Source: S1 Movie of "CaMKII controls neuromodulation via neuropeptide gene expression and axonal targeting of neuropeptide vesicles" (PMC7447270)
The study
The authors culture hippocampal neurons from newborn mice with floxed α- and βCaMKII genes, add Cre-recombinase (double knockout, DKO) or inactive Cre (control, WT), and test what these kinases do in the trafficking and release of dense-core vesicles (DCVs), which carry neuropeptides and neuromodulators such as BDNF.

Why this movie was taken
It illustrates the live DCV fusion assay at day 17-18 in culture. Left panel WT, right panel DKO. Green is presumably BDNF-pHluorin, dim in acidic vesicles and brighter at neutral pH, on fusion or in NH4Cl. Magenta is not explained; it is probably the CFP cell label, possibly Synapsin-mCherry. The bottom strip is a timeline across both panels with a moving green marker: cyan stripes are two trains of 8 one-second bursts at 50 Hz, yellow is presumably NH4Cl, used to reveal all labelled vesicles. Stated acquisition 2 Hz; printed clock 00:00 to 02:00, read as min:s. No scale given.

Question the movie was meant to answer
When and where does the BDNF-pHluorin signal change during stimulation and NH4Cl, and do WT and DKO neurons differ?

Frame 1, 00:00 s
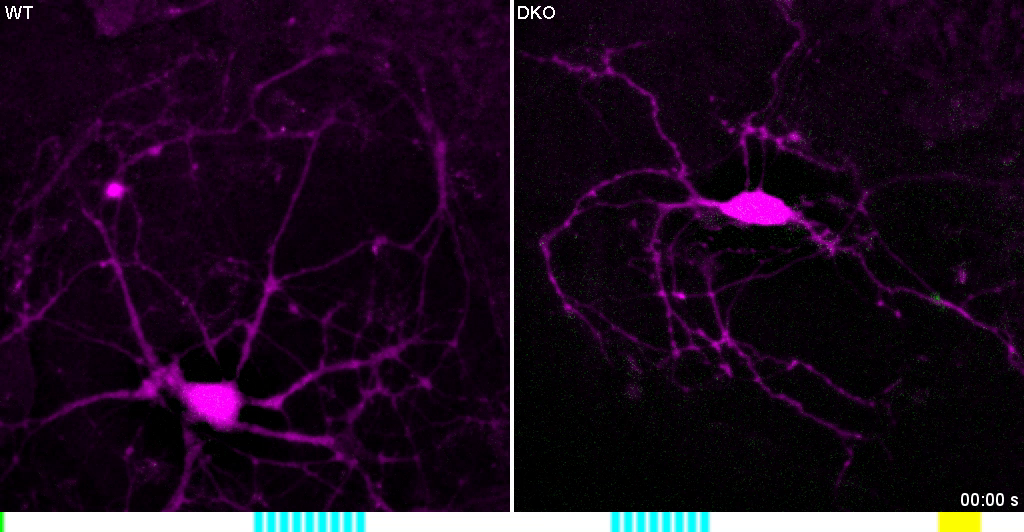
Each panel shows a mature hippocampal neuron with a soma and branched neurites, one with CaMKII (WT) and one lacking the α and β forms (DKO). In neurons generally, dense-core vesicles bud from the Golgi, are carried along microtubules by motors into axons and dendrites, and fuse only sparsely, mostly when repeated high-frequency firing raises calcium. Their lumen is acidic, which quenches BDNF-pHluorin. A fusion pore lets protons escape, so the cargo should light up as a spot, then fade if it diffuses away or the vesicle reseals and reacidifies. Two burst trains, at about 30 and 72 s, will test evoked fusion; presumed NH4Cl, at about 110 s, should neutralise vesicles that have not fused and reveal the labelled pool.

Both neurons are now at rest, before any stimulus, and BDNF-pHluorin is almost invisible. That does not by itself prove acidic vesicles: even the somata, which in such cultures normally glow at rest from cargo passing through a poorly acidic trans-Golgi (PMC7890040, with a sister cargo), show only fine grain. The resting signal has therefore probably been subtracted, so the movie reports changes from rest. A faint spot overlaps one DKO neurite; a single frame cannot tell whether it belongs to the cell. The other marker fills somata and neurites continuously, fitting a cytosolic label better than a synaptic one. The DKO cell still bears long, branched neurites.

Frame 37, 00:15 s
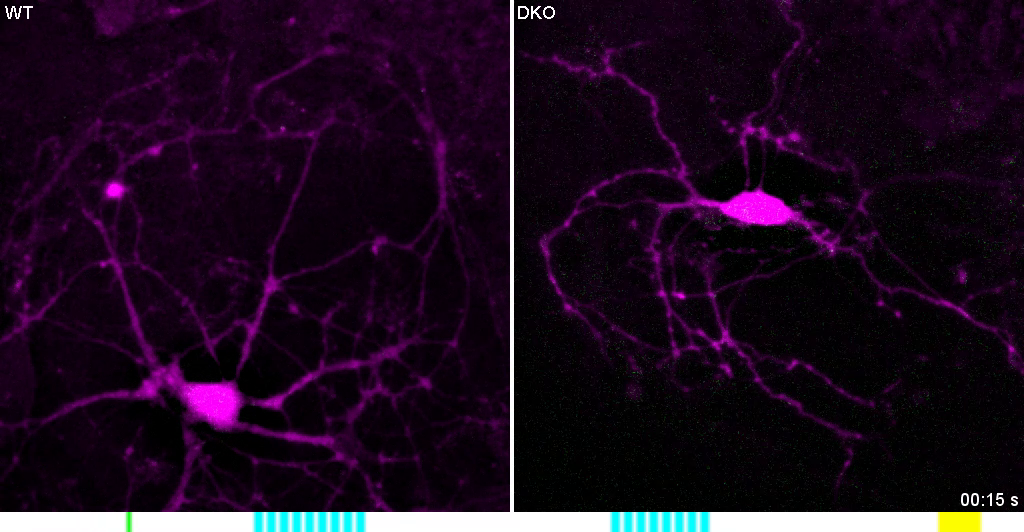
Both neurons stay at rest, and neither shows a convincing fusion event in the 15 s before the first burst train. No new BDNF-pHluorin spot lights up sharply and stays on a labelled neurite, WT or DKO. This fits dense-core vesicles that remain closed when calcium is low; in similar hippocampal neurons single action potentials trigger none of these fusions, and only repeated or prolonged calcium rises do (PMC6187028). It gives each cell a quiet baseline, but cannot yet show whether the DKO neuron has fewer vesicles or less BDNF-pHluorin.

The faint spot on the DKO neurite is unrelated to the neuron: it leaves the neurite, drifts across the space beside it while changing shape, and exits the field by about 10 s. It is probably fluorescent debris floating in the medium; a carrier in an unlabelled axon is less likely, given its diffuse outline. The other marker does not change at all between frames and may be a single still image, so it cannot be used to judge whether the neurites move.

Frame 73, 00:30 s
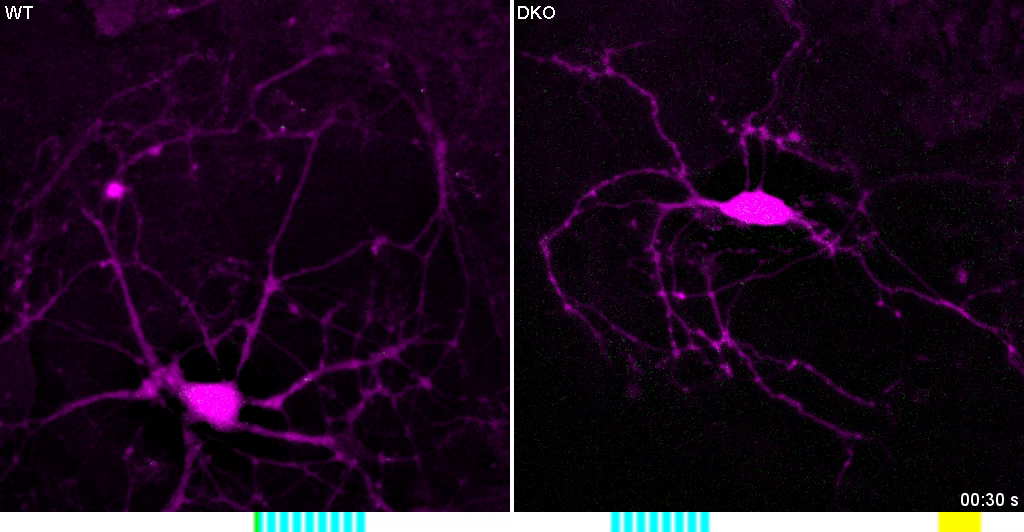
Both neurons complete their 30 s of rest with almost no visible secretion, and the first bursts are only now beginning. Neither the WT nor the DKO cell shows a convincing, stationary rise in BDNF-pHluorin from fusion, so most labelled vesicles probably remain closed. Any evoked calcium entry has barely started, so this frame still serves as baseline and says nothing about release without CaMKII.

The DKO neuron does show transport: from about 21 s a tiny spot becomes visible on a thin neurite, pauses near 24-28 s and then moves on along the same process. A spot that follows a neurite, stops and restarts fits a motor-driven carrier whose cargo is not fully quenched, such as a poorly acidified vesicle or an endosome, rather than a fusion event. Vesicle transport therefore still occurs without α and β CaMKII. In the WT cell, one pinpoint beside a long upper branch brightens slowly from about 6 s, at the edge of a spot that is already bright in the still cell label. It is probably a pre-existing bright body shifting slightly, not new fusion.

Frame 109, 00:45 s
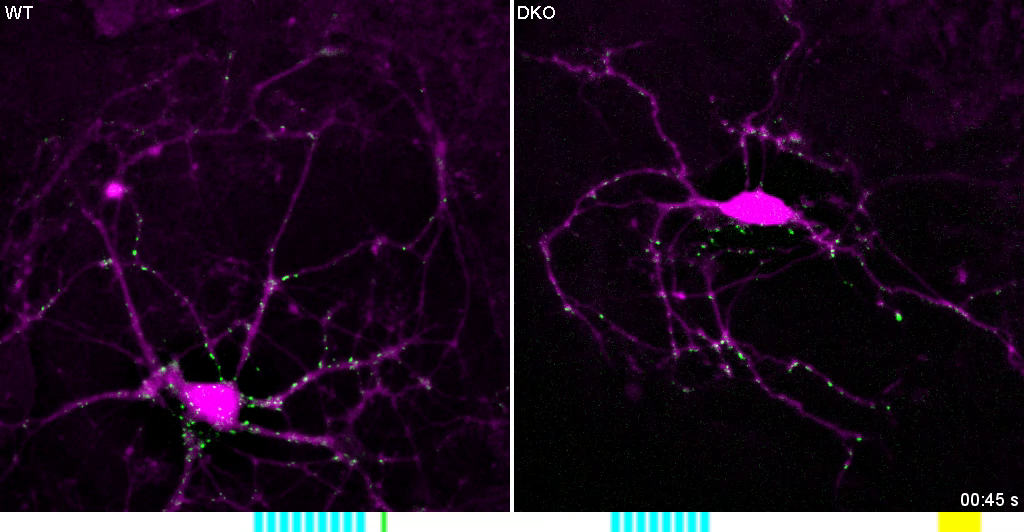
Repeated firing has now driven dense-core vesicle fusion in both neurons. Each burst probably opens voltage-gated calcium channels; calcium then triggers SNARE-mediated fusion, and the open pore neutralises the lumen so that BDNF-pHluorin lights up. The WT response is front-loaded: many spots surround the soma and proximal dendrites within the first bursts, about half of its sites are lit by 33 s, and few join after about 40 s. The DKO neuron starts with fewer spots but keeps adding them at a nearly steady rate until about 41 s, on its distal branches too. Each burst may recruit fewer vesicles in this cell, or its fusion may be more axonal: in other hippocampal neurons about 80% of fusion is axonal and continues through stimulation, whereas dendritic fusion is concentrated in the first 10 s (PMC6187028). One cell of each kind cannot decide.

Many spots lie along thin or barely labelled processes, probably axons crossing dendrites and soma. Most remain visible about 2 s after the train ends, so cargo is probably held at the fusion site, with little immediate reacidification.

The DKO neuron clearly secretes, so α and β CaMKII are not indispensable for evoked fusion. By the end of the train it shows about 105 spots against 130 in WT, a difference that vesicle pool size could explain; the NH4Cl step should test that.

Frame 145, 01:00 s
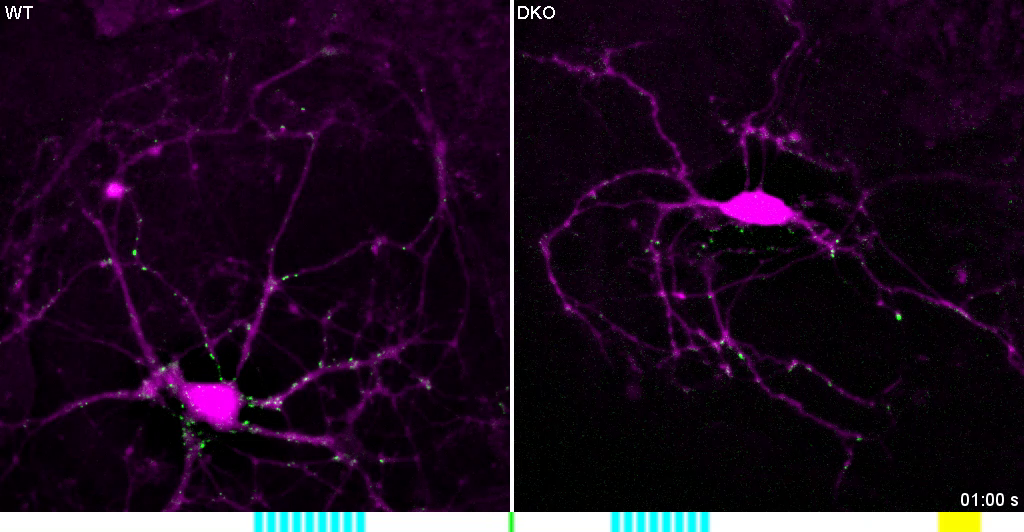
Both neurons are now in the pause between trains, and the secretory response is winding down. With firing stopped, calcium has probably returned toward rest, and few new fusion sites appear. One spot on an upper WT branch lights up at about 51 s and stays, so it could be a late fusion.

Many existing BDNF-pHluorin spots dim gradually in place over the 15 s, including those beneath the DKO soma and along its lower branches. By 60 s a typical WT site keeps about two thirds of its signal and a typical DKO site about half. Fading without movement fits either cargo slowly dispersing from an open vesicle or a pore that reseals and lets the lumen reacidify; these frames cannot separate the two. Spots over the WT soma are the least reliable, because bleaching of the bright soma pulls its signal below the subtracted resting level and can hide them. Other spots persist, notably near the WT soma and one bright site beside a DKO neurite, so some cargo probably stays trapped in a neutral environment.

Meanwhile the small mobile carrier on the thin DKO neurite keeps moving in stops and starts, while the fused sites stay still. Fading and persistence occur in both genotypes, so neither visibly requires α or β CaMKII.

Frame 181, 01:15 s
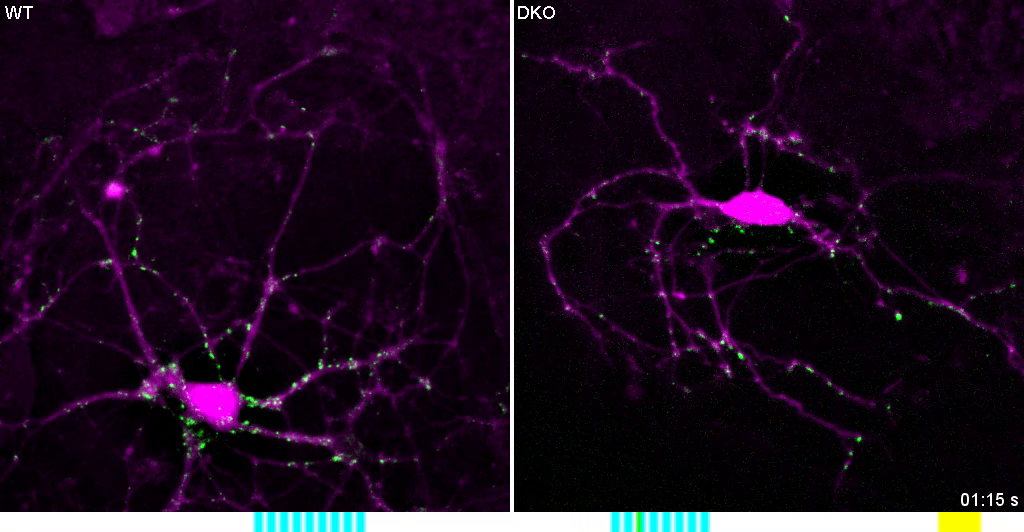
Both neurons are secreting again: the second train is about three bursts in, and renewed calcium entry is probably driving another wave of dense-core vesicle fusion. Until about 71 s both cells stayed quiet, with older BDNF-pHluorin spots persisting or dimming. Spots then increase from about 72 s, and by 75 s they are denser around the WT soma and on its proximal dendrites and reach thin, far branches. The DKO neuron also responds, beneath its soma and on several distal neurites, with about 80 spots against 140 in WT. Few spots show over the WT soma itself this time, but bleaching of the subtracted soma signal may hide fusion there.

A full pool of ready vesicles running out would not explain why fusion slowed in the first WT train; some remained or were replenished during the pause, or the slowing lay in calcium entry or release itself.

Many sites that had dimmed brighten again in place, in both genotypes. Resealed vesicles may be reopening, or new vesicles may be fusing at the same preferred sites. The lower DKO count still needs comparison with its total labelled pool.

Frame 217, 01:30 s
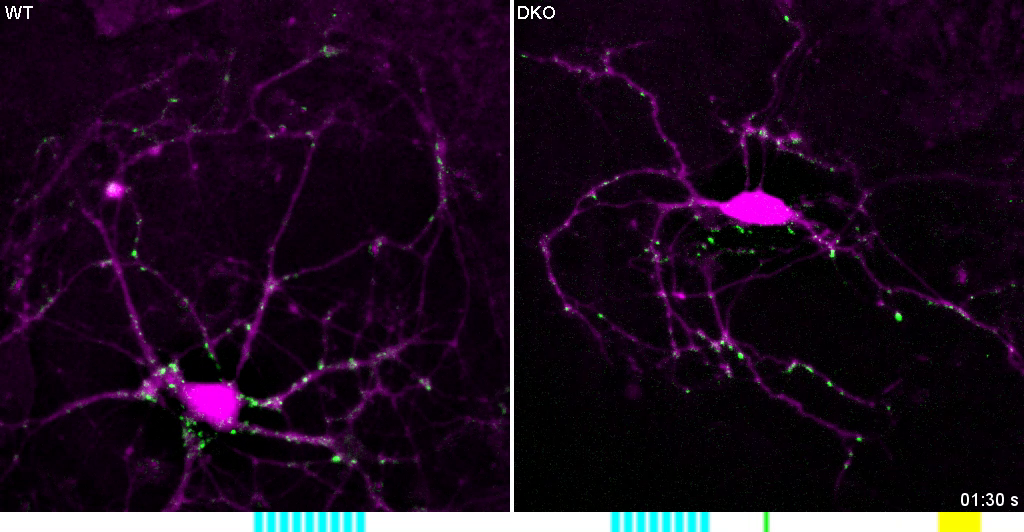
Both neurons finish the second burst train at about 83 s and then pass from secretion into decay. While firing continues, fusion adds to existing sites as well as making new ones: in each cell about three quarters of the sites lit in the first train brighten again, and roughly 80 WT and 45 DKO sites light up for the first time. In the WT cell, BDNF-pHluorin strengthens at the base of a dendrite beside the soma and on far upper and side branches. In the DKO cell, spots on one lower branch brighten and nearly merge into a row by 83-85 s, and a site at the base of a dendrite also gains signal. The merging could be several vesicles fusing close together, or released cargo spreading along the membrane.

The WT cell slips briefly out of focus at about 85-87 s, so spots that seem to spread and then return near 88 s are not cargo dispersal or new fusion. Apart from that, few new sites appear once firing stops, as expected if calcium is falling again. By 90 s a typical site keeps nearly four fifths of its 83 s signal in both WT and DKO, although the bright DKO site beside a neurite barely fades. Early loss of cargo signal is therefore alike with and without CaMKII in these two cells. The NH4Cl step must still show whether fewer DKO spots mean fewer labelled vesicles.

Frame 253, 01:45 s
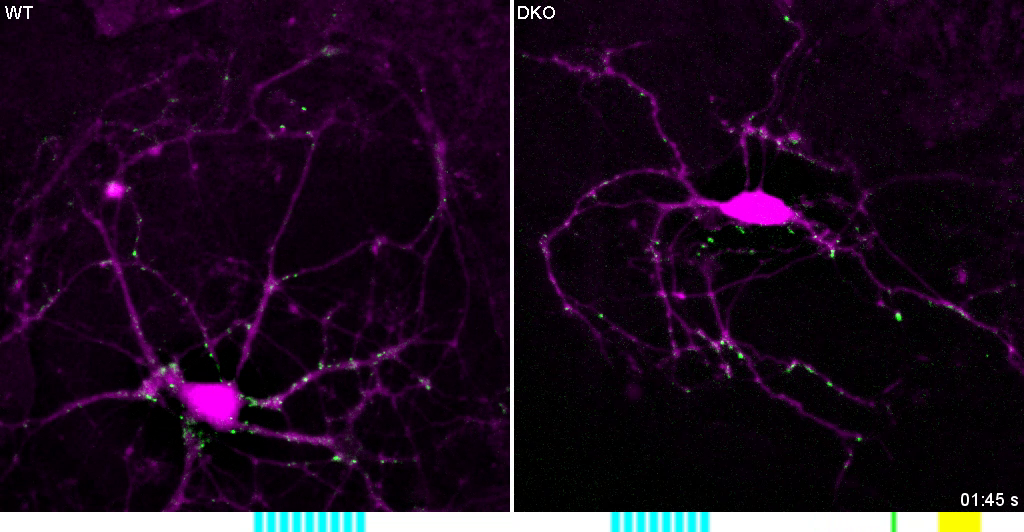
Both neurons remain unstimulated, and loss of BDNF-pHluorin signal now outweighs any new fusion. In the WT cell, spots dim steadily in place around the soma, and many on the far upper and side branches become very faint; DKO sites fade too, including the thin row beneath the soma and parts of the lower-branch row. Visible spots fall from about 125 to 95 in WT and from about 105 to 65 in DKO since 90 s, so the loss is substantial without CaMKII as well as with it. Cargo dispersal or resealing and reacidification could each explain this, with some bleaching.

The loss is uneven: the bright site beside a DKO neurite and clusters near the WT soma persist, so some cargo probably stays in a neutral environment, tethered at the surface or inside vesicles that remain open. Two or three spots on an upper WT branch are brighter than at 90 s, and a few DKO spots brighten too, possibly late fusion driven by residual calcium or spontaneous activity. These remaining spots are the background against which NH4Cl, about 5 s away, must reveal the unfused pool.

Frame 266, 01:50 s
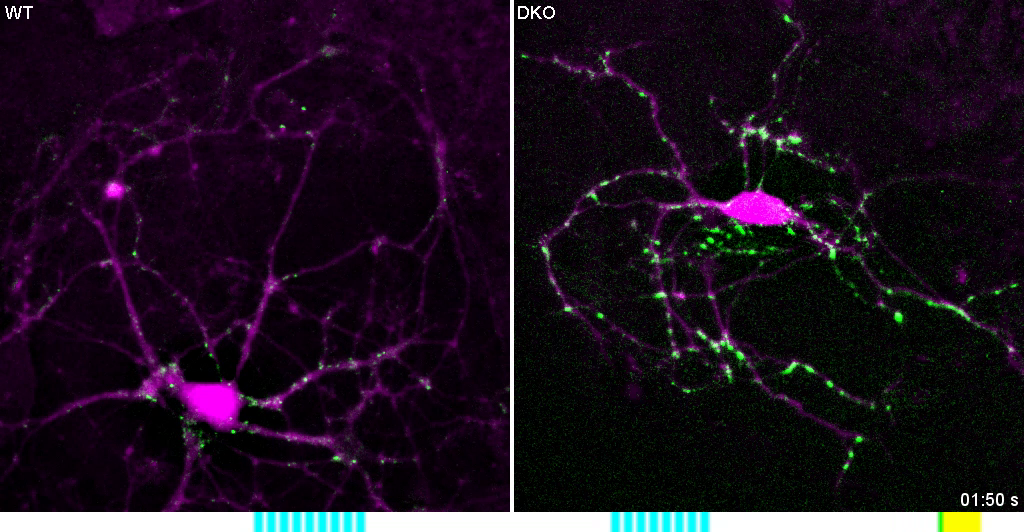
The DKO neuron now reveals its store of unfused dense-core vesicles, while the WT neuron has barely responded. Both cells stayed quiet until just before 110 s. Then, as presumed NH4Cl begins, BDNF-pHluorin lights up within about half a second beneath the DKO soma and along near and distal neurites, many of them blank during both trains. Ammonia probably crosses the membranes and binds protons inside the vesicles, unquenching cargo without fusion; firing had added sites more gradually. Diffuse background across the DKO panel rises at the same moment, so changed display or acquisition may exaggerate the brightness, but not create the new rows of spots.

The DKO cell therefore still makes labelled vesicles and carries them far into its neurites, leaving many unreleased. A newly visible chain leads to the persistent bright site, which probably lies on a thin axon.

The WT lag probably reflects when the solution reached that separately recorded cell. Pool sizes cannot be compared until it responds.

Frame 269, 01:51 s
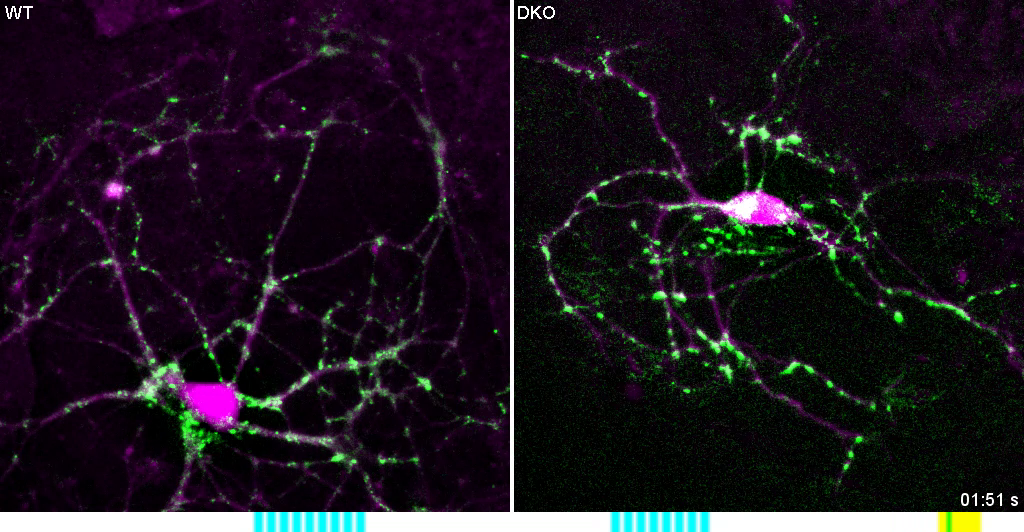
The WT neuron now exposes its unfused dense-core vesicles too, a little under 2 s after the DKO cell. Between consecutive frames, roughly half a second, BDNF-pHluorin lights up along nearly all its neurites, densest beneath the soma and on proximal dendrites. So sudden and widespread a rise, with no firing, fits ammonia reaching the cell and neutralising closed vesicles, and supports solution arrival as the cause of the lag. Many newly lit sites were blank during both trains, so this cell also released only part of its pool.

The DKO neuron is still unmasking: its thin neurites brighten by more than half again, and part of the soma brightens strongly. That somatic gain probably comes from acidic compartments such as newly made vesicles or endolysosomes, with some from the Golgi. It appears late partly because the subtracted soma first has to regain what bleaching removed. Faint meshes beside some DKO neurites grow clearer, perhaps fine processes or an underlying glial cell.

Both genotypes hold labelled stores. The WT pool looks denser, but the signal may still be rising and display noise differs, so the release fraction cannot be judged by eye.

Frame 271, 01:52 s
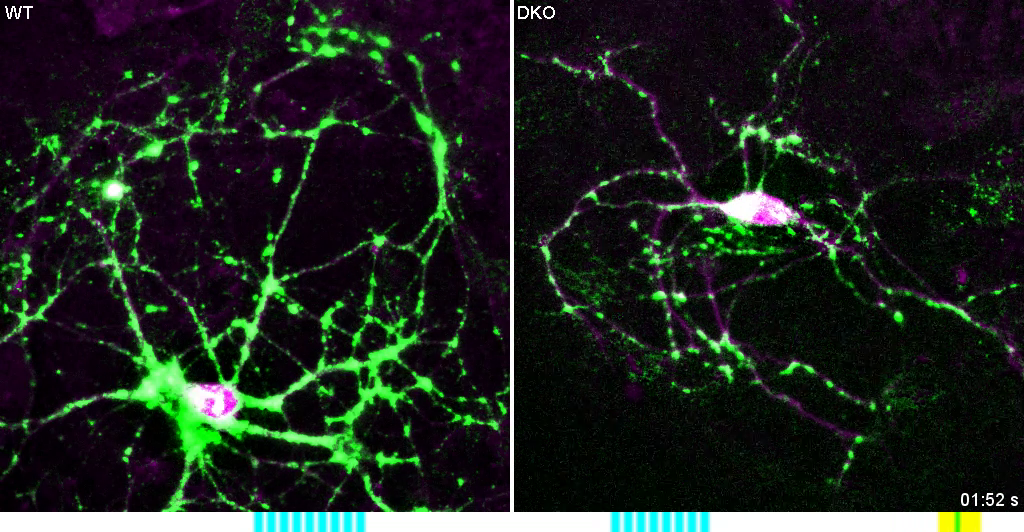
The WT neuron is still unmasking its vesicle store, now shown to be far larger than its fused sites implied. In its fine neurites most of the BDNF-pHluorin rise comes within just under a second, from about a sixth to four fifths of its final level, while spots along nearly every neurite swell and merge, filling the proximal dendrites. Ammonia is probably neutralising tightly packed vesicles and other acidic compartments, although display saturation now hides single vesicles. The WT soma lights up slightly later, in patches around a darker area that could be the nucleus, fitting Golgi, new vesicles or endolysosomes; its subtracted, partly bleached resting signal also delays the visible rise.

The DKO neurites are still brightening too, by about a third, and their soma fills further. A cluster of spots that began to appear a second ago far to the side of the DKO cell becomes clear, away from labelled neurites. It may sit on fine axon branches, or be cargo taken up by a glial cell, since cultured astrocytes can internalise BDNF (PMC8551197).

The WT cell's greater number of fusion sites may therefore partly reflect a bigger labelled pool, rather than more efficient release. One cell per genotype cannot settle this.

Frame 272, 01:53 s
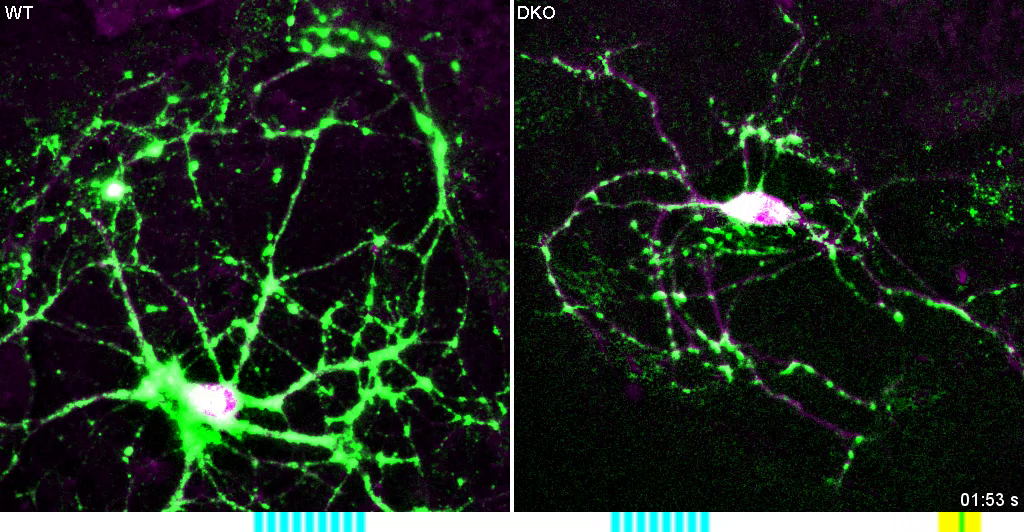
Both neurons have now unmasked most of their neurite vesicles but are still gaining signal. Over this half second BDNF-pHluorin in fine, unsaturated neurites rises by about a tenth in both WT and DKO, so ammonia is still neutralising vesicles there; thick WT dendrites look steady mainly because the display is saturated. The largest visible gain is in the WT soma, which brightens until only a patchy rim on one side stays dark, and the DKO soma fills in slightly.

The later somatic rise may reflect large, strongly buffered acidic compartments such as Golgi or endolysosomes, a thicker cell body in which many organelles add their light, or a subtracted resting signal that has to be overcome first. The dark central area I suggested could be the nucleus has mostly filled, which weakens that reading, although out-of-focus light from cargo above or below a nucleus could cover it.

The distant cluster beside the DKO cell gains about a fifth. The WT pool still looks larger, but saturation prevents a vesicle count by eye.

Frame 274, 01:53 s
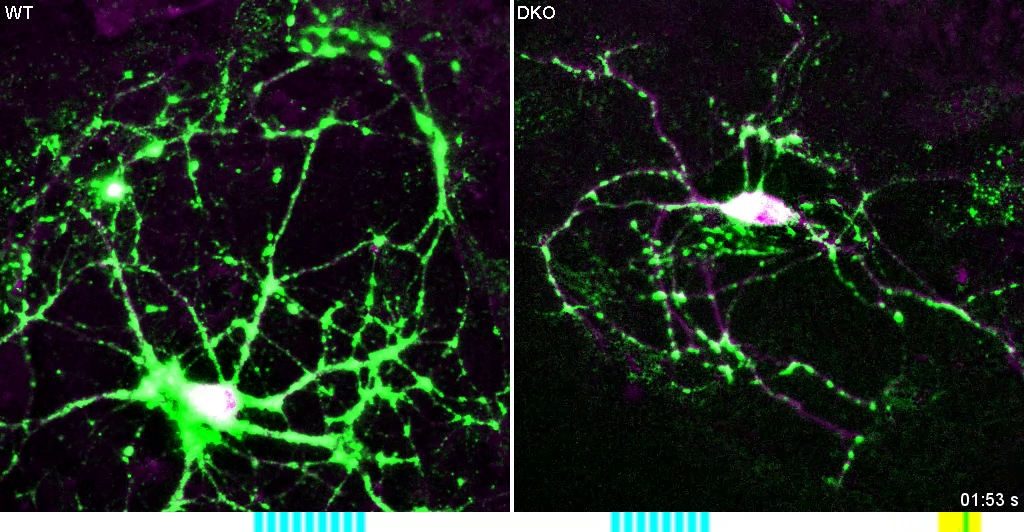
Both neurons are nearing the end of unmasking. In fine neurites BDNF-pHluorin still gains a little, about 6% in WT and 9% in DKO, while spots keep the same positions; this fits the last vesicles being neutralised as ammonia equilibrates, rather than fusion or transport. The WT soma loses most of its remaining dark patches, leaving a small unlit edge, and the DKO soma changes only slightly.

A rounded body beside an upper WT branch, carrying both labels, also gains a wider glow over this half second. It could be a small neighbouring cell body or a swollen, possibly degenerating, neurite. Its late rise resembles that of the soma, so it probably holds many acidic compartments stacked in depth, with out-of-focus light making the glow. A burst of release is less likely, since ammonia is acting and no firing is being evoked.

The distant cluster beside the DKO cell also brightens a little more, so it responds to ammonia over the same seconds as the neuron. The apparent difference in labelled pool persists.

